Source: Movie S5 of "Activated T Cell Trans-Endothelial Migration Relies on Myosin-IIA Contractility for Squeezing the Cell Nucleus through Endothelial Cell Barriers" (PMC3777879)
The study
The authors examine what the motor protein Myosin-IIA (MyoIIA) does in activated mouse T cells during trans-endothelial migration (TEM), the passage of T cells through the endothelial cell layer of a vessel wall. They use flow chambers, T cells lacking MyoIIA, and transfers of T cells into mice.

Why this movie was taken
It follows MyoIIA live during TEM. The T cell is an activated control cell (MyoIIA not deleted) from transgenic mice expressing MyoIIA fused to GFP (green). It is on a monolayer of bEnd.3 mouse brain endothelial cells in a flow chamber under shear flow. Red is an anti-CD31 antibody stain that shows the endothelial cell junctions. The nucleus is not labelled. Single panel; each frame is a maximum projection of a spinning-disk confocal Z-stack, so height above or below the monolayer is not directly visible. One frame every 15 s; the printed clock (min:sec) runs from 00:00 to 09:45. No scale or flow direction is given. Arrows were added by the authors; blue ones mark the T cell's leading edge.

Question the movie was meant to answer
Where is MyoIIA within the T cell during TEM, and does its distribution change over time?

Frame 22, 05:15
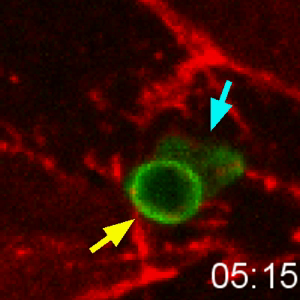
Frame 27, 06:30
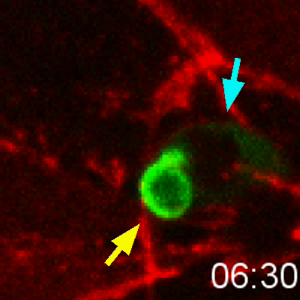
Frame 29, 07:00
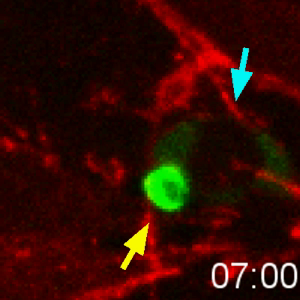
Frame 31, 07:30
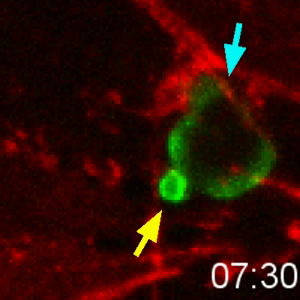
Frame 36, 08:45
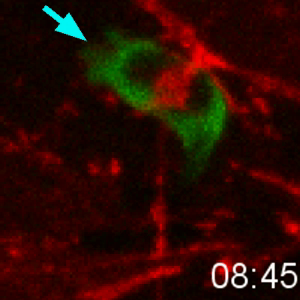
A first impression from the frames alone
MyoIIA builds up in the shrinking rear while the front dims, then is lost from it within about 30 s once the bulk has moved ahead. Seen: from 06:00 the body shrinks, yet its MyoIIA crescent thickens and saturates the display by 07:00, while the front dims. By 07:30 the rear is a small ring and a MyoIIA rim surrounds the dark region ahead. Simple outflow of cytoplasm should carry soluble motor forward, so the rear seems to retain or recruit MyoIIA until a late release. Known: in other cells, confinement that stretches the nuclear envelope can raise cortical myosin II through cPLA2. Inference: wedging of the nucleus could switch on this build-up, and its passage could end it, giving self-timed contraction. Rounding upward of the body would also concentrate signal.

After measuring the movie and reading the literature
T cell's rear motor concentrates, then empties forward
In one filmed T cell squeezing through a vessel-wall layer, the shrinking rear holds on to its contractile motor protein, which becomes denser, and then over about a minute the signal leaves the rear while the rest of the cell gains a similar amount.

What cannot be tested comes first. There is one GFP-MyoIIA cell and one passage, no nuclear label, and a clipped maximum projection. The proposed trigger, a wedged nucleus, therefore stays open.

A T cell crossing a vessel wall sends a thin front beneath the endothelium and then brings its bulky body through a small hole. Here the lagging body stays at the CD31 strand and shrinks. The first reader saw its MyoIIA brighten, then vanish. In this cell (1 of 1) both happen, with corrected timing.

The rear becomes denser without visibly gaining motor. From 05:15 to 07:00 its radius falls from 34 to 22 px and mean GFP doubles, while summed GFP stays at 339-375k. At constant density the sum would have dropped to 239k by 06:00, when only 5% of rear pixels are clipped; 361k was measured. A simulated shell that keeps its protein gives the same flat sum. Later the evidence weakens: by 07:00, 36% of pixels are clipped and the rear looks filled, so a flat sum could hide either a gain of about 25% or a loss of about a third. The front dims mainly before this window, at 05:00-06:00, and a MyoIIA-rich bleb folds into the rear by 06:30.

The loss has two parts. After the densest frame, 07:15, the rear first simply gets smaller while staying about twice as dense as at the start. From 07:30 to 08:00 its peak then drops from 211 to 51 at nearly constant size. Rear signal falls 58% in 30 s and 92% in 60 s from 07:00. Fixed masks show a matching gain elsewhere, and the total is roughly steady, so motor seems to be handed forward.

Some results count against a wedge switch. Rear MyoIIA fell from 348k to 252k during the 03:45-04:45 stall and recovered before the stated window, as a contraction cycle might do. The dark centre fills in as a dark region opens ahead, so peak density seems late in nuclear exit, or after it. That is inference.

The source paper is the nearest known work. It says uropod enrichment peaks as the cell squeezes through, and Fig 4A pictures this cell before, during and after the loss. It gives no measured time course in the parts read. Rear myosin in confined monocytes and cPLA2-driven recruitment are known. What is left is a small quantitative addition from one cell. Summed, unclipped stacks with a nuclear label in several cells would decide whether the late fading follows nuclear exit.

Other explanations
1. Optics or rounding only (15%). Contributes: a filled ball brightens the projection by about 1.5 times. Against: the early, shell-like, little-clipped phase already departs from constant density; S2 dye behaves oppositely, but it is another cell, widefield and display-clipped early.
2. Some active net recruitment (25%, can coexist). For: rear sum +49% from 04:45 to 05:45; clipping could hide up to +25% later. Against: whole-cell displayed total also rose (527k to 606k) then, so part may be projection; no gain seen 06:00-07:00.
3. Nuclear wedge via cPLA2 (10%). For: known in compressed cells (review). Against: MyoIIA fell during the 03:45-04:45 stall with a dark-centred rear; density rose as the dark region moved out. No nuclear label or inhibitor.
4. Rear-front contraction cycle (20%, overlaps 2). For: fall and recovery at 03:45-05:45 with front extension and retraction. Against: two swings only.
5. Bleb folding back into the rear (likely contributor, one event): crescent at 06:00-06:15, merged by 06:30.
6. Remnant shed or out of focus: possible for the last 5% after 08:00 only.
7. Bleaching, repeated frames: rejected.

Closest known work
Nearest: PMC3777879 (opened), the source paper: same cell, same build-up; loss pictured in Fig 4A but not described or measured. Left as new: a one-cell estimate that the sum stays flat as the rear shrinks, and the two-part loss.
PMC11068741 (opened): confined monocytes, myosin light chain high at a contracting rear; no passage-timed loss in passages read.
PMC6581778 (opened): lymphocyte LifeAct during TEM in vivo; actin goes to mid-cell then front or occasionally uropod; not myosin.
PMC12867410 (review, opened): nuclear envelope stretch, cPLA2, cortical myosin II; the proposed trigger, untested here.
PMC6474329 (opened): MyoII activity and dendritic-cell constriction passage; no live rear-myosin time course in passages read.
PMC4491822 (abstract only): transient MyoIIA shift to the front in dendritic cells.
PMC8184920 (abstract only): uropod myosin II activation.

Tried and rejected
Constant-density outflow: rejected up to 07:30, not after. Net gain in 06:00-07:00: not seen, but clipping limits the test. Moving-mask artefact in the transfer: rejected with fixed masks. Bleaching or background focus loss: not supported. Void area as a nucleus measure: threshold-dependent, qualitative only. A check sums counted the yellow arrow; replaced by a check. Clipped pixels cannot be restored, and summed Z-stacks are not available. A late search failed, allowance used.

